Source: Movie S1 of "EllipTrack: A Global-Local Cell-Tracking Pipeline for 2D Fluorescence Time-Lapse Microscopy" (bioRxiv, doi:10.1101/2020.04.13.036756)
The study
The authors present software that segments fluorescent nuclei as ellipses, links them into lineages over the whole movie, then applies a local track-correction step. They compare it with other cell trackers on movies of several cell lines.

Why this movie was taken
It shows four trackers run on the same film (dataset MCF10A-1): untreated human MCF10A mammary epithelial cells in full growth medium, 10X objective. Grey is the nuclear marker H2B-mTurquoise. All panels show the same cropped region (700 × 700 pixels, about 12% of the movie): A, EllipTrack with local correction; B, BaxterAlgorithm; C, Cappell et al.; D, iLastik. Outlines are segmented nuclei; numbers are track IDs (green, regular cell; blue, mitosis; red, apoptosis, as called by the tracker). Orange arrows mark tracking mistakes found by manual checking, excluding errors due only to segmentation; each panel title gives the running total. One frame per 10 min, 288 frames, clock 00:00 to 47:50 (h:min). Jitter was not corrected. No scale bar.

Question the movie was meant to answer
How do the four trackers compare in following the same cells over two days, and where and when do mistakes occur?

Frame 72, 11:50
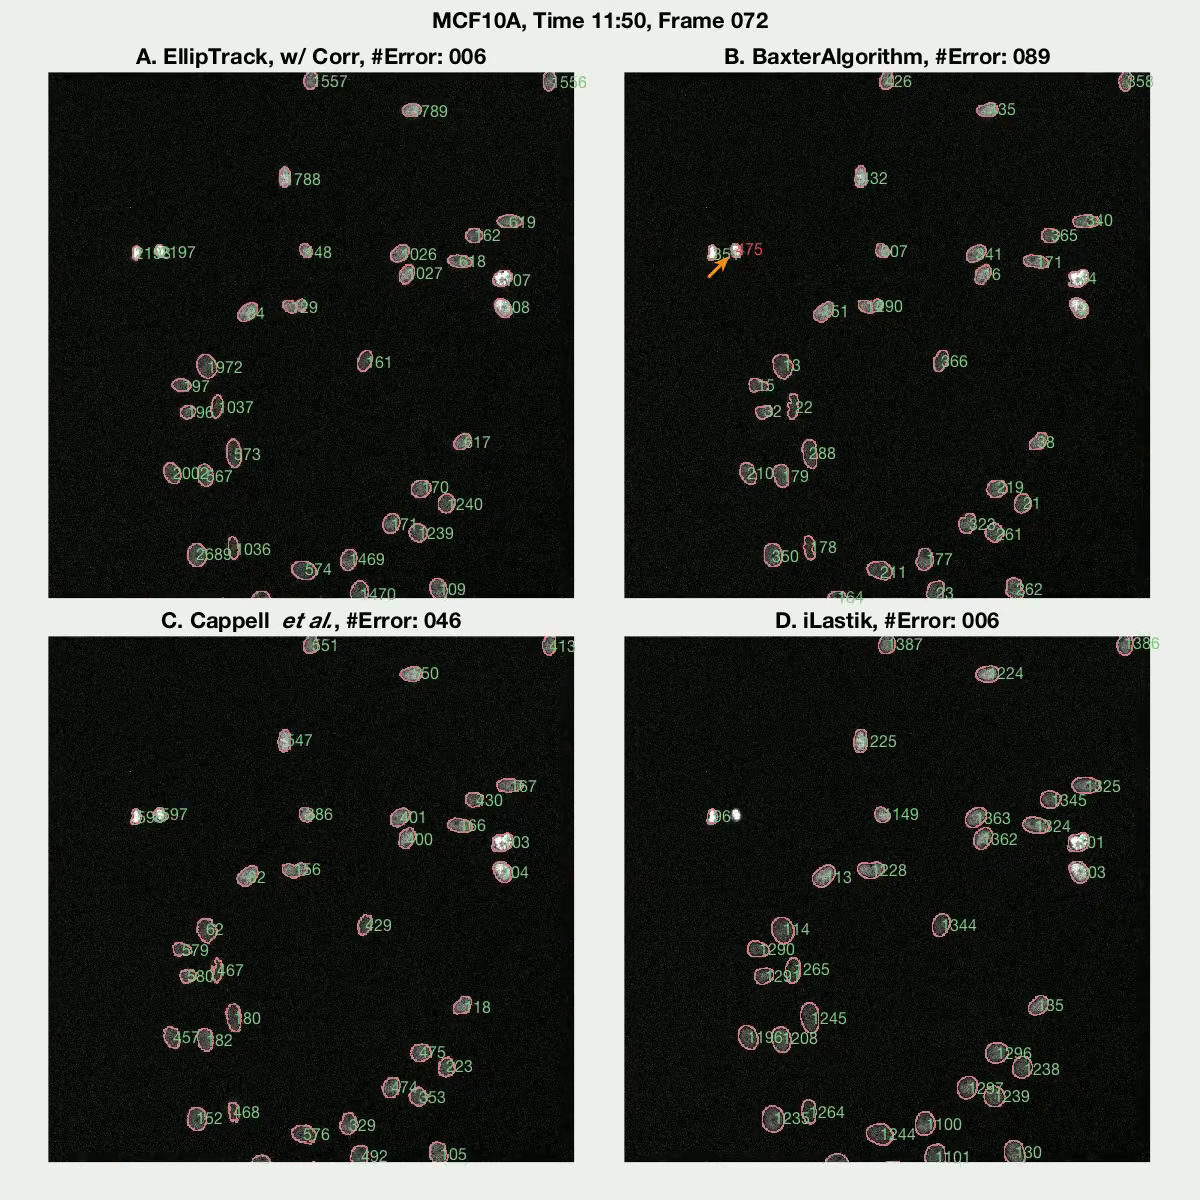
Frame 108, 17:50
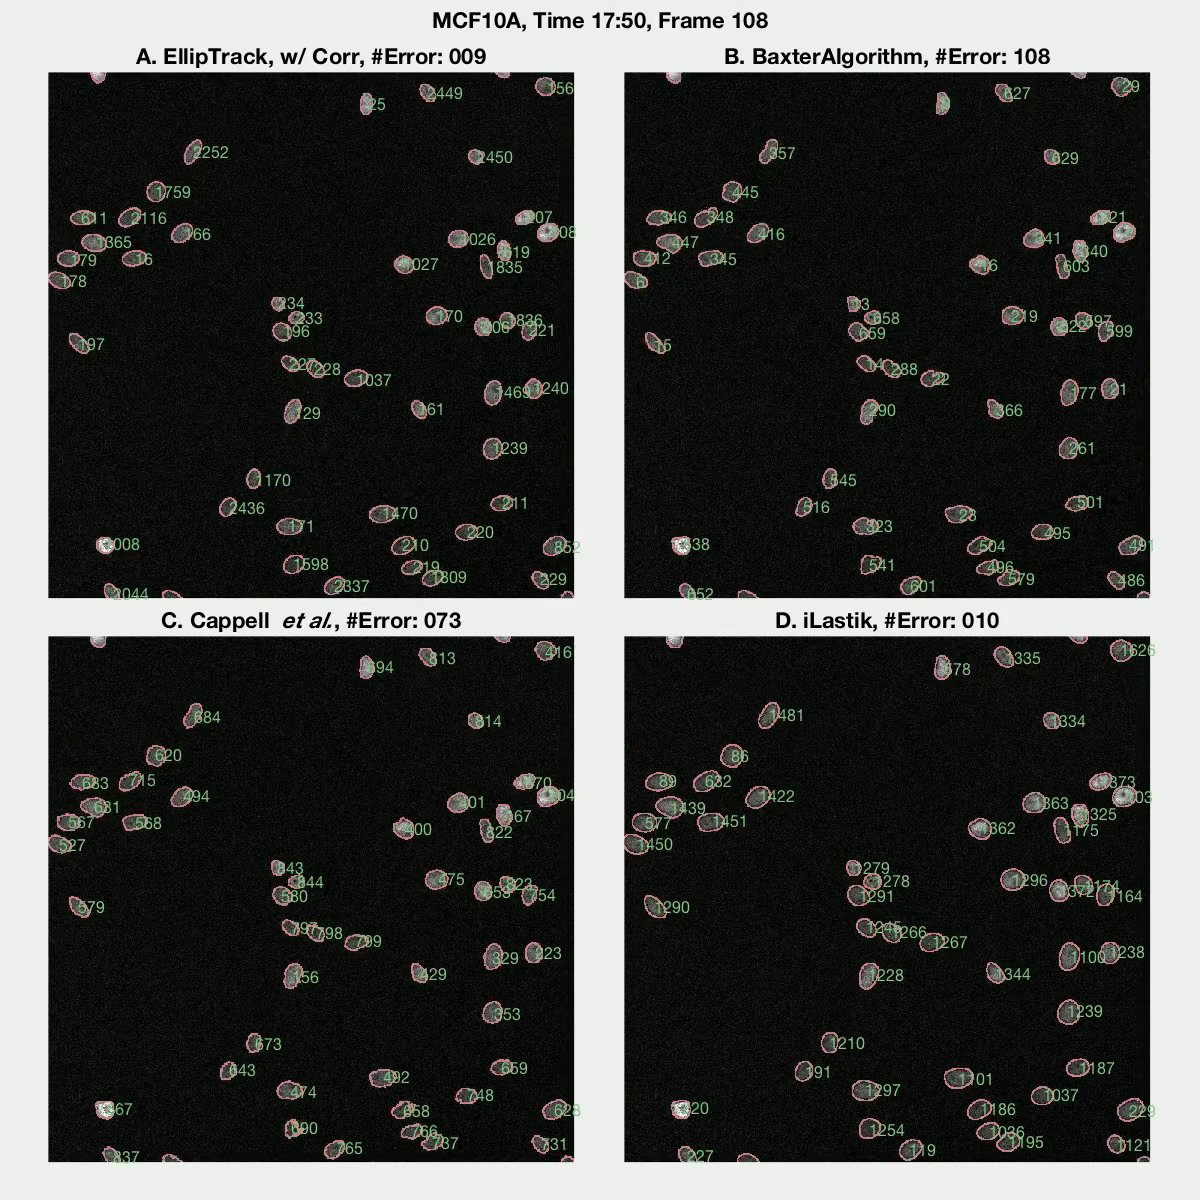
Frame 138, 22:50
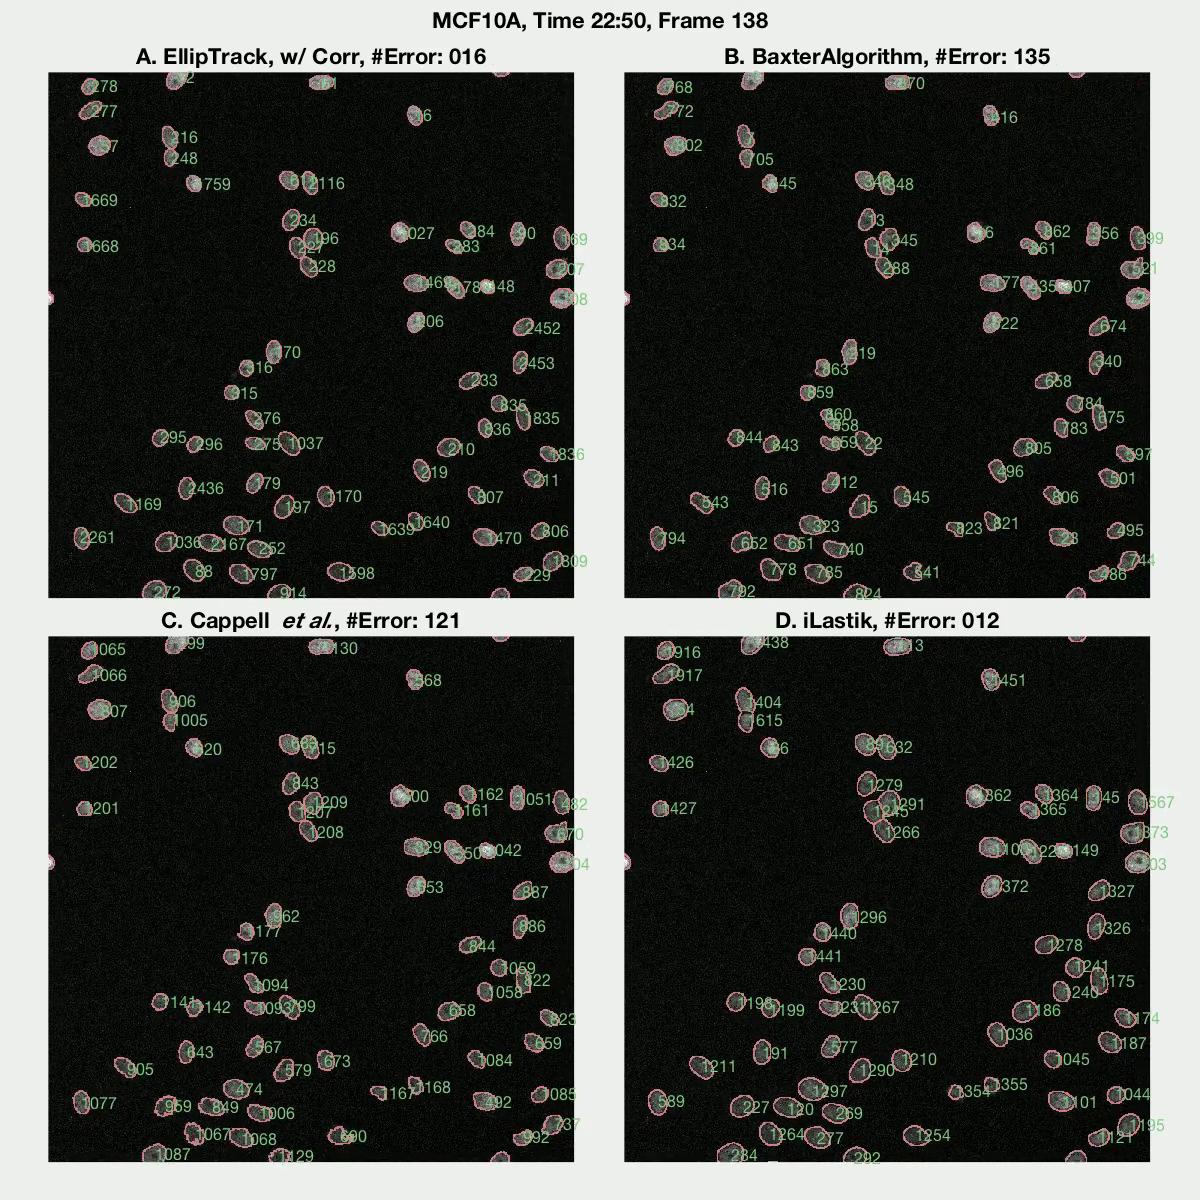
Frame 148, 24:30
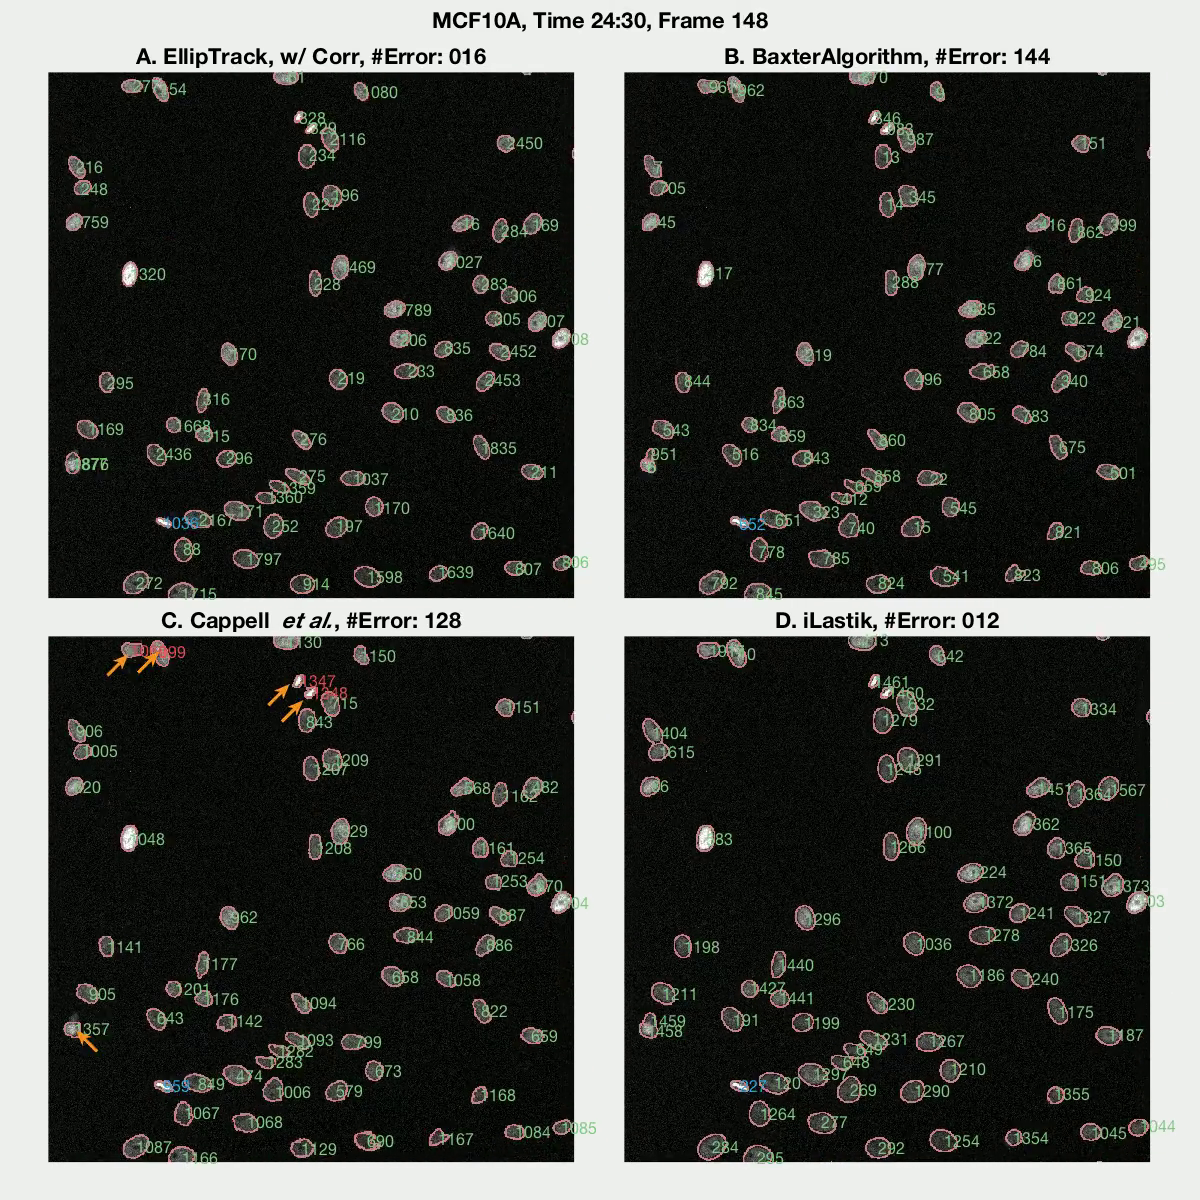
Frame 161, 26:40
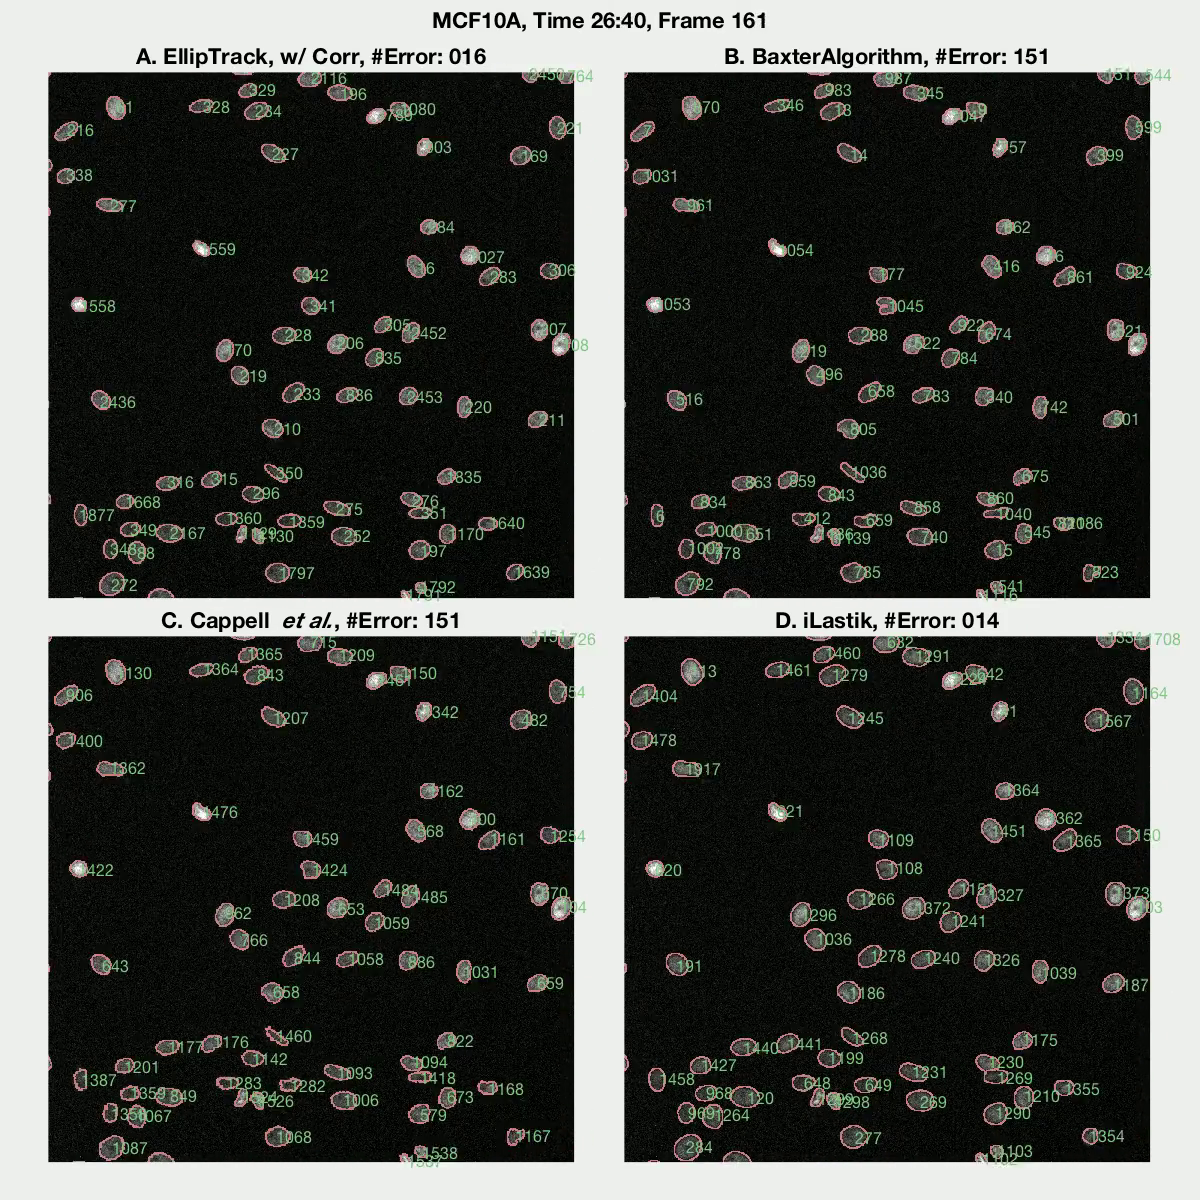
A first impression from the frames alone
A cell approaches mitosis, backs out, and does not divide for 48 h. Seen: it compacts by about a quarter near 11:50 beside a neighbour that goes on to divide, then re-expands by 13:00 with no visible condensed chromosomes. It never divides, and its H2B rises by about half. Known: stressed cells can retreat from very early prophase (antephase), and G2 exit can lead to permanent arrest or endoreplication. Inference: a spontaneous G2/antephase exit is possible. Simple rounding followed by respreading could also give transient compaction.

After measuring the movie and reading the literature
Non-dividing cell whose nucleus shrinks and recovers
One breast epithelial cell stays undivided for the whole two-day film and its nucleus twice shrinks by a fifth to a third and recovers; nothing shows that it began mitosis and backed out, although the nuclear marker alone cannot rule this out.

What cannot be tested comes first. The movie shows only H2B, so DNA content, CDK2 activity and cell height are unknown for this cell, and there is no second movie. Everything below concerns one cell.

That cell, iLastik 103, was followed through 288 of 288 frames without dividing. Its single dark nucleolus gives it the ring look. It ends with an area of 530 against a field median near 207, and H2B signal rises by 52% after the event. The 12 h compaction is real and modest, about 20%, with total H2B changing by no more than about 10%; by 14 h it is only partly reversed. An apparent dip near 15 h is edge clipping. At 25 h the nucleus shrinks again, by about 31%, and recovers. The first reader did not report that second episode.

Did it approach mitosis? Neighbour 101 on the same frames turns granular, falls below half its area and divides at f80-81. Cell 103 never does so by eye. Yet two measurements go against a clean dismissal. Its nucleolus softened at f67-72 (contrast 0.57-0.62 to 0.72) before recovering, and 101 moved to a similar 0.78. Its trough, area 0.79 and brightness up to 1.21, also lies within the range of 21 mitosis-bound tracks in their last 30 minutes before brightening. Duration separates them better: only 2 of the 21 stayed compacted without brightening for four frames or more, while 103 stayed small for about two hours. The recurrence 13 h later, with the same softening, also fits ordinary nuclear shape change better than mitotic retreat. One interphase daughter of 101 shows a clear shrink-and-recover episode, but no background rate could be established.

My reading, at about 75%, is interphase change of nuclear projection in an arrested or very slow cell. The cause is untested. Fast migration was my first idea and failed: only 1 of 2 compactions falls on a speed peak. Staying undivided while growing needs no aborted mitosis, since daughter 1372 did so for 33.7 h.

All four source figures and the searched text report nothing on this cell. A non-dividing MCF10A minority is known (PMC5608403), as is late-G2 exit (PMC5007458, PMC10338338). Antephase shows no visible condensation, so shrinkage cannot mark it. The CDK2 sensor was imaged in this experiment and would decide. The observation is partly confirmed; retreat from mitosis is not supported but not excluded, about 12%.

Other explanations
(a) Reversal from antephase or early prophase, about 12%. For: amplitude, brightness and nucleolar contrast at 12 h overlap values just before mitosis; coincides with mitotic entry of neighbour 101. Against: about 2 h compacted with no granular chromatin by eye, CV flat at 0.23-0.25, nucleolus still visible; a second, larger compaction 13 h later with a similar softening (0.54 to 0.68-0.69); no evidence of G2. Antephase by definition has no visible condensation, so shrinkage is not evidence for it.
(b) G2 exit or endoreplication unrelated to compaction, about 20%, can coexist with the best explanation. For: very large nucleus, H2B 2.5-fold over the film. Against: H2B-FP is not DNA; 44k is below the 54-58k of 101 before mitosis, but expression differs between cells.
(c) Measurement artefact, about 8% at 12 h: two thresholds agree and the nucleus is whole in f66-82. The f85-95 dip is certainly clipped. At 25 h the nucleus lies close to the edge and may be slightly clipped in some frames.
(d) Missed mitosis, below 1%. (e) Track swap, below 1%: the two trackers viewed keep one label over f62-85; nucleus continuous throughout.

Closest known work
Nearest, opened: PMC5608403. Unperturbed MCF10A; 95.6 +/- 5.4% divide at least once in 24 h, and a CDK2-low subset has no mitosis for 24 h ('prolonged quiescence', not senescent). Same: line and non-dividing minority. Differs: CDK2 measured, 24 h. Left as new: one 48 h example with two nuclear shrinkages of unknown cause; whether it is quiescent is untested.
Opened: PMC5007458. RPE cells in late G2/antephase leave the cycle after low DNA damage; a few undamaged cells lose cyclin B1 spontaneously; no visible condensation; cites earlier reports of prophase reversion under stress. Differs: cyclin B1 and centrosome markers, irradiation.
Opened: PMC10338338. Up to 15% of post-restriction-point MCF-10A cells exit to a 4N G0-like state when mitogen/CDK4/6 signalling is lost. Differs: not full medium.
Not opened (search results): PMC6726894, PMC6627020, PMC3409679.

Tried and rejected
Motility burst as the cause: dropped after 1 of 2 compactions and no consistent dip at 4 speed peaks. 'Nucleolus unchanged': dropped; it softens and recovers. Mitotic amplitude as a discriminator: dropped, because selection was on brightness; only pre-jump values kept. Dip at 15 h: edge clipping. Compaction rate in controls: tracks too fragmented and scan too impure. Daughter 1373 was measured only over f208-288, so it is not counted as undivided since birth. Literature searches found no report of such compaction.

